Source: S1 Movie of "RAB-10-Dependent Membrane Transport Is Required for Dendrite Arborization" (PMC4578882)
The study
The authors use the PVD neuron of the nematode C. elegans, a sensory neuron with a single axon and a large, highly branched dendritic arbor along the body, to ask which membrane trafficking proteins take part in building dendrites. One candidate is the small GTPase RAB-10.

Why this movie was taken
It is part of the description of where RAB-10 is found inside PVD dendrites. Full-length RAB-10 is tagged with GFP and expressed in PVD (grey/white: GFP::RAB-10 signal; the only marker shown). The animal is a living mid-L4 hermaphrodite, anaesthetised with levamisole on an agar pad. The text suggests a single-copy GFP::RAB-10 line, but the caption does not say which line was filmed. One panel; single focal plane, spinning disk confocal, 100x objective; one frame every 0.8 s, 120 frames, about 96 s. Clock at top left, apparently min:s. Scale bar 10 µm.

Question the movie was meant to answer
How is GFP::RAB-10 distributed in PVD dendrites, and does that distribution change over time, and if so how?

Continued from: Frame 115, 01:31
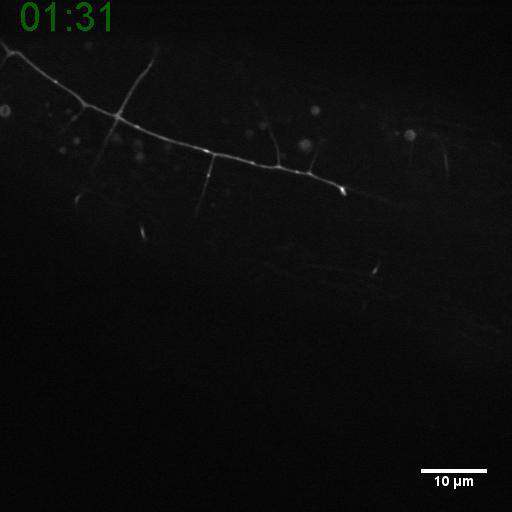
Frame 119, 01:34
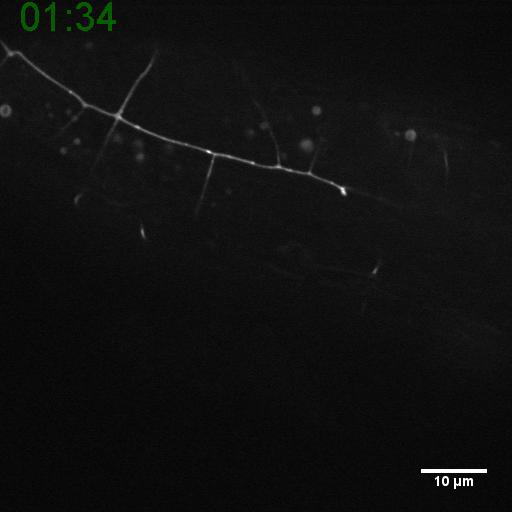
The RAB-10 carrier in the secondary ends its stall and resumes its inward run. From about 3 µm it moves to about 2.5 µm by 01:32, 1.6 µm by 01:33 and roughly 1 µm from the branch point by 01:34, near 1 µm/s. It becomes faint against the brighter base of the branch, so its arrival in the primary is not seen. The stall was therefore temporary, and RAB-10 membrane does travel down most of this side branch's visible length.

In the primary, the forward carrier before the crossing secondaries advances almost 3 µm in about 3 s, near 0.9 µm/s, and ends about 3 µm short of the next branch point. A fainter forward spot ahead of it reaches the crossing junction. The carrier that retreated creeps forward by half a micrometre and stays about 1 µm from its branch point, while the faint backward one drifts on beyond it. Between the last two branch points, the remaining spot moves backward by about 1 µm.

The nearer compartment, the resident spot and the branches hold still, so RAB-10 occupies both mobile and anchored compartments at the same time.

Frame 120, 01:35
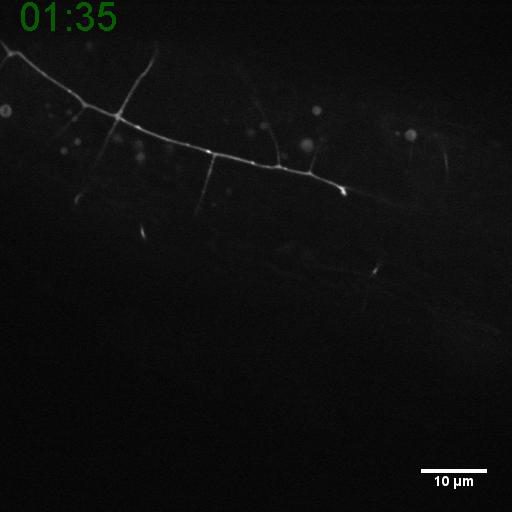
RAB-10 carriers are still moving both ways as the movie ends. The spot between the last two branch points continues backward by about 0.7 to 0.8 µm in this frame and ends about 1 µm from the branch point ahead of it, while the branches stay put. About 1 µm/s after its earlier drift the same way fits motor-driven transport, and it is one of several backward carriers in this movie. Opposing motors could drive the two headings. Microtubules of mixed polarity could too, but in PVD each primary dendrite has mostly one orientation (PMC4669152), which favours opposing motors.

Other carriers pause. The one that retreated stays about 1 µm from its branch point, and the forward runner before the crossing secondaries is fainter and still about 3 µm short of its next branch point, perhaps stalled. The carrier in the secondary can no longer be separated from the branch base, so it may have arrived there, though dispersal would look the same. A small spot just before the end patch is also lost, though slight dimming contributes.

The nearer compartment and the resident spot hold still, and no branch grows or retracts.

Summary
PVD supplies a large dendritic arbor from a distant soma, and RAB-10, a Rab GTPase that acts in endocytic recycling in other cells, probably marks part of that membrane traffic. GFP::RAB-10 forms a continuous signal, probably cytosolic protein plus unresolved vesicles, with brighter compartments on top. Carriers move along the primary dendrite from the first seconds to the last, in both directions. One runs forward to the visible end at about 2 µm/s (00:02 to 00:08). Backward carriers converge on a compartment beyond the crossing junction (by 00:20). One spot then leaves it for each direction, and the backward track can be followed for more than 25 µm (00:22 to 00:58). The brightest carrier enters at 00:44, runs forward at about 1 to 1.8 µm/s, shuffles past the mid-dendrite branch (01:14 to 01:24), then retreats through it by 01:29. Another moves inward along a secondary (01:20 to 01:34) with a stall. One compartment about 3.5 µm past the junction stays put throughout. These speeds suit microtubule motors. No branch visibly grew or retracted.

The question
GFP::RAB-10 is spread along the primary dendrite and secondaries and enriched in discrete spots. Its distribution changes within seconds: some spots stay at fixed sites, while others run, pause, reverse or pass one another. The movie answers this clearly for the primary dendrite, with forward runs (00:02 to 00:08, 00:28 to 00:44, 00:44 to 01:12, 01:26 to 01:34) and backward runs (00:09 to 00:58, 01:18 to 01:33). Among the frames shown again, 01:04, 01:20 and 01:35 show the main carrier before, beyond and back across the branch point. Evidence for the secondaries is partial, resting mainly on one spot, and higher-order branches are barely sampled. Outward and inward along the primary cannot be assigned without the soma. Motors, cargo and function are not tested.

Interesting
1. Carriers moved both ways along the same stretch, and the clearest forward runs (about 1 to 2 µm/s) tended to be faster than backward ones (about 0.5 to 1 µm/s). Opposing motors could explain this; mixed microtubules are less likely, because PVD's anterior primary dendrite is mostly minus-end-out and its posterior one mostly plus-end-out (PMC4669152). The two directions are secure, the speed difference only suggestive in one animal. Imaging EBP-2::GFP comets with RAB-10 in another colour, and acute kinesin or dynein loss, would test it.

2. The main carrier slowed at two branch points, then shuffled and reversed, but other carriers crossed branch points with no lasting stop. Junctions are therefore not obligatory barriers; a local track end or a tug-of-war is a guess. Many kymographs with labelled microtubules would test whether delays cluster at branches.

3. The compartment near the crossing stayed put while carriers passed it both ways (about 00:26 and 01:01). It could be an anchored recycling endosome that exchanges membrane with carriers. Its persistence is secure; exchange is a guess, since overlap is not fusion. Photobleaching or photoconverting RAB-10 there, plus endosomal markers and faster imaging, would test it.

